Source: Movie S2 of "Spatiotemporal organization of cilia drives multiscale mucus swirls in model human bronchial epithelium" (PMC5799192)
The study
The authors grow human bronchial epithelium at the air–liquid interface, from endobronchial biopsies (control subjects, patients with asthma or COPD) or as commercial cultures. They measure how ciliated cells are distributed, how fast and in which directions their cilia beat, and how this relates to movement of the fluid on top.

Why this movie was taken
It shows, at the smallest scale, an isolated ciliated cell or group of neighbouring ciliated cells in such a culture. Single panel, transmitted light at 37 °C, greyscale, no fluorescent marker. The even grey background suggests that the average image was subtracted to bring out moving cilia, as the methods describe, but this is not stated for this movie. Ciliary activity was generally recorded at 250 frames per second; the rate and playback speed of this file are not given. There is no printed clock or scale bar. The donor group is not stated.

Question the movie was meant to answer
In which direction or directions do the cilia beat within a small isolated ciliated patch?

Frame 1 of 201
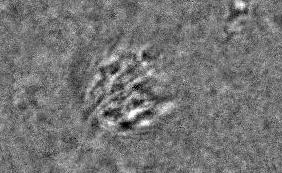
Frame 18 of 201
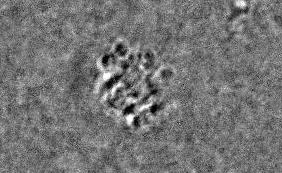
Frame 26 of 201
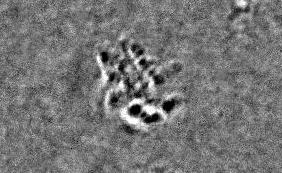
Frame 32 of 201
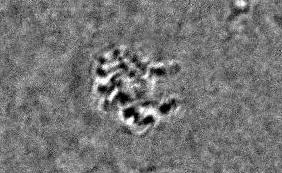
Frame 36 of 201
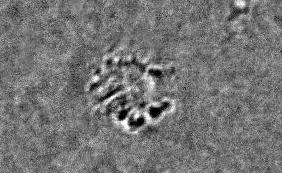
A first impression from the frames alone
Touching groups of cilia keep different rhythms, and one overtakes the other without locking. Seen: the flatter flank returns to matching postures about every 42 frames (bundle pair drawn out at frames 81, 123, 165). The far steep end does so about every 47-48 (compact body leaving the fan at about 12, 60, 108, 155, 201). The flank turns back after the steep end in the first beat, nearly with it in the second, about nine frames before it in the third and 14 before in the fourth. Known: neighbouring cilia can synchronise through fluid, and cilia within one cell often share a frequency. Inference: these are at least two oscillators, probably separate cells, whose coupling is too weak to lock over four beats.

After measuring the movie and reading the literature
Touching patches of cilia beat at different rates
In one small island of human airway cilia, a group along one edge beats about 14% faster than the group it touches, so it goes from lagging to leading within four beats; this is most simply two neighbouring cells, each keeping its own rate, although no cell border is marked.

Two things could not be tested and limit every conclusion: no cell borders are marked in this movie, and the two groups slip past each other by only about half a cycle, too little to tell lasting independence from slow locking.

The observation itself holds. In this one island, the flatter flank repeats its postures every 42 frames and the far steep end every 47-48. The flank turns over 6.5 frames after the steep end, then 0.9, 8.3 and 13.6 frames before it. All four flank intervals are shorter than all three steep intervals, a 14% difference (p = 0.029, the best such few beats can give). The period map steps between the groups within one or two 6-pixel patches on the right and centre, but mixes at the left edge. The slower side is itself uneven, at 47.5 to 50 frames, with a possible third rhythm in a small bundle followed for about three beats.

The likeliest reading is neighbouring cells with their own rates. The paper calls this a group of neighbouring cells and says cilia on one cell share a frequency. This remains an inference. The first reader's cause, coupling too weak to lock, is untested: the flank slows from 39.8 to 43.8 frames while its lead grows, so mutual pulling, slow locking and plain drift all remain open.

Movie S1 shows what touching patches do in another field. With patches cut without using frequency, 31 of 60 touching pairs differ by more than 1 Hz (assuming 250 fps). Among pairs whose patches are internally uniform, 9 of 17 differ that much and 5 are nearly equal. Nine of nine clean pairs chosen from the first half kept their difference in the second half. Against a simple rule, 43 of 120 patches had unlike halves, so patches may merge cells, and touching pairs were slightly more alike than shuffled ones (p = 0.06). An earlier slip test chose pairs by their difference and is no longer used as evidence.

This is expected biology. The paper's Fig S2B already shows abutting patches of different frequency. The nearest opened paper, on zebrafish (PMC9940908), links frequency patches to single labelled cells. What remains new is a clear beat-by-beat example of one touching pair in human culture, not a measurement of coupling. Longer recordings with labelled borders and a known frame rate would be needed for that.

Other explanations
1) One oscillator with beat-to-beat jitter: against, 4 of 4 flank intervals are shorter than 3 of 3 steep ones (p = 0.029, limited by n) and the map is a step. About 4%. 2) One cell carrying two steady rhythms: no border label; against, the Methods statement; partly for, 43 of 120 Movie S1 patches with unlike halves, though merged cells explain this equally. About 15%. 3) A pair on the way to locking, or mutual pulling: the flank slows from 39.8 to 43.8 as its lead grows, the lag change per beat goes -7.4, -7.4, -5.3, and the right side speeds up from 51 to 48. A curved fit leaves less residual (0.23 vs 0.58 frames) but with one extra term on four points, so it decides nothing; drift fits too. About 30%; compatible with separate cells. 4) Imaging artefact: uneven sampling would shift both regions alike; overlap can blur the border but not create two periods. About 1%. 5) Waveform difference mistaken for timing: each period comes from a region's own repeats. About 1%.

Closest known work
Nearest: PMC9940908 (opened at passages), zebrafish nose: frequency heterogeneous and patchy, patch frequency corresponds to a labelled cell, global synchrony ruled out. Same principle; what is left here is a beat-by-beat example of one touching pair in human culture. PMC5799192 (source): same cultures, one frequency per cell, neighbours of different colour on the frequency map; no phase analysis found. PMC6467870 (opened at passages): human airway cultures do not beat uniformly or synchronously over a field; a statistical coordination length, not pairs. PMC9680496 (review, opened at passages): hydrodynamic and cytoskeletal coupling of neighbouring cilia. PMC10394421 (opened at passages): beat-frequency and coverage mapping; no neighbour slip there. PMC7242329 (seen in search only): beat direction, not phase.

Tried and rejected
Withdrawn as evidence: the first Movie S1 slip test. Its 26 pairs were found by frequency difference and 14 of them picked for tracking, so slip was nearly guaranteed. Even there, 8 of 14 traces had moments of reversed slip, and (385,386), (371,385) and (261,277) flattened or turned back late; within-domain controls ranged 0.08-0.95 cycle (3 of 7 at 0.40 or more). Replaced by a check, with patches cut without using frequency and pairs chosen on one half and tested on the other. Results there that go against a simple 'each cell its own clock': 29 of 60 touching pairs do not differ by more than 1 Hz, 5 of 17 clean pairs differ by less than 0.4 Hz, 43 of 120 patches have unlike halves, and touching pairs are slightly more alike than shuffled ones (median 1.10 vs 1.43 Hz, p = 0.06), so some local sharing is possible. Not used: PCA crossings in mixed centre and top-right regions, smoothed period curves near the file ends, and the mirrored angles of a check. From a check, orientation varies more gradually than rhythm.

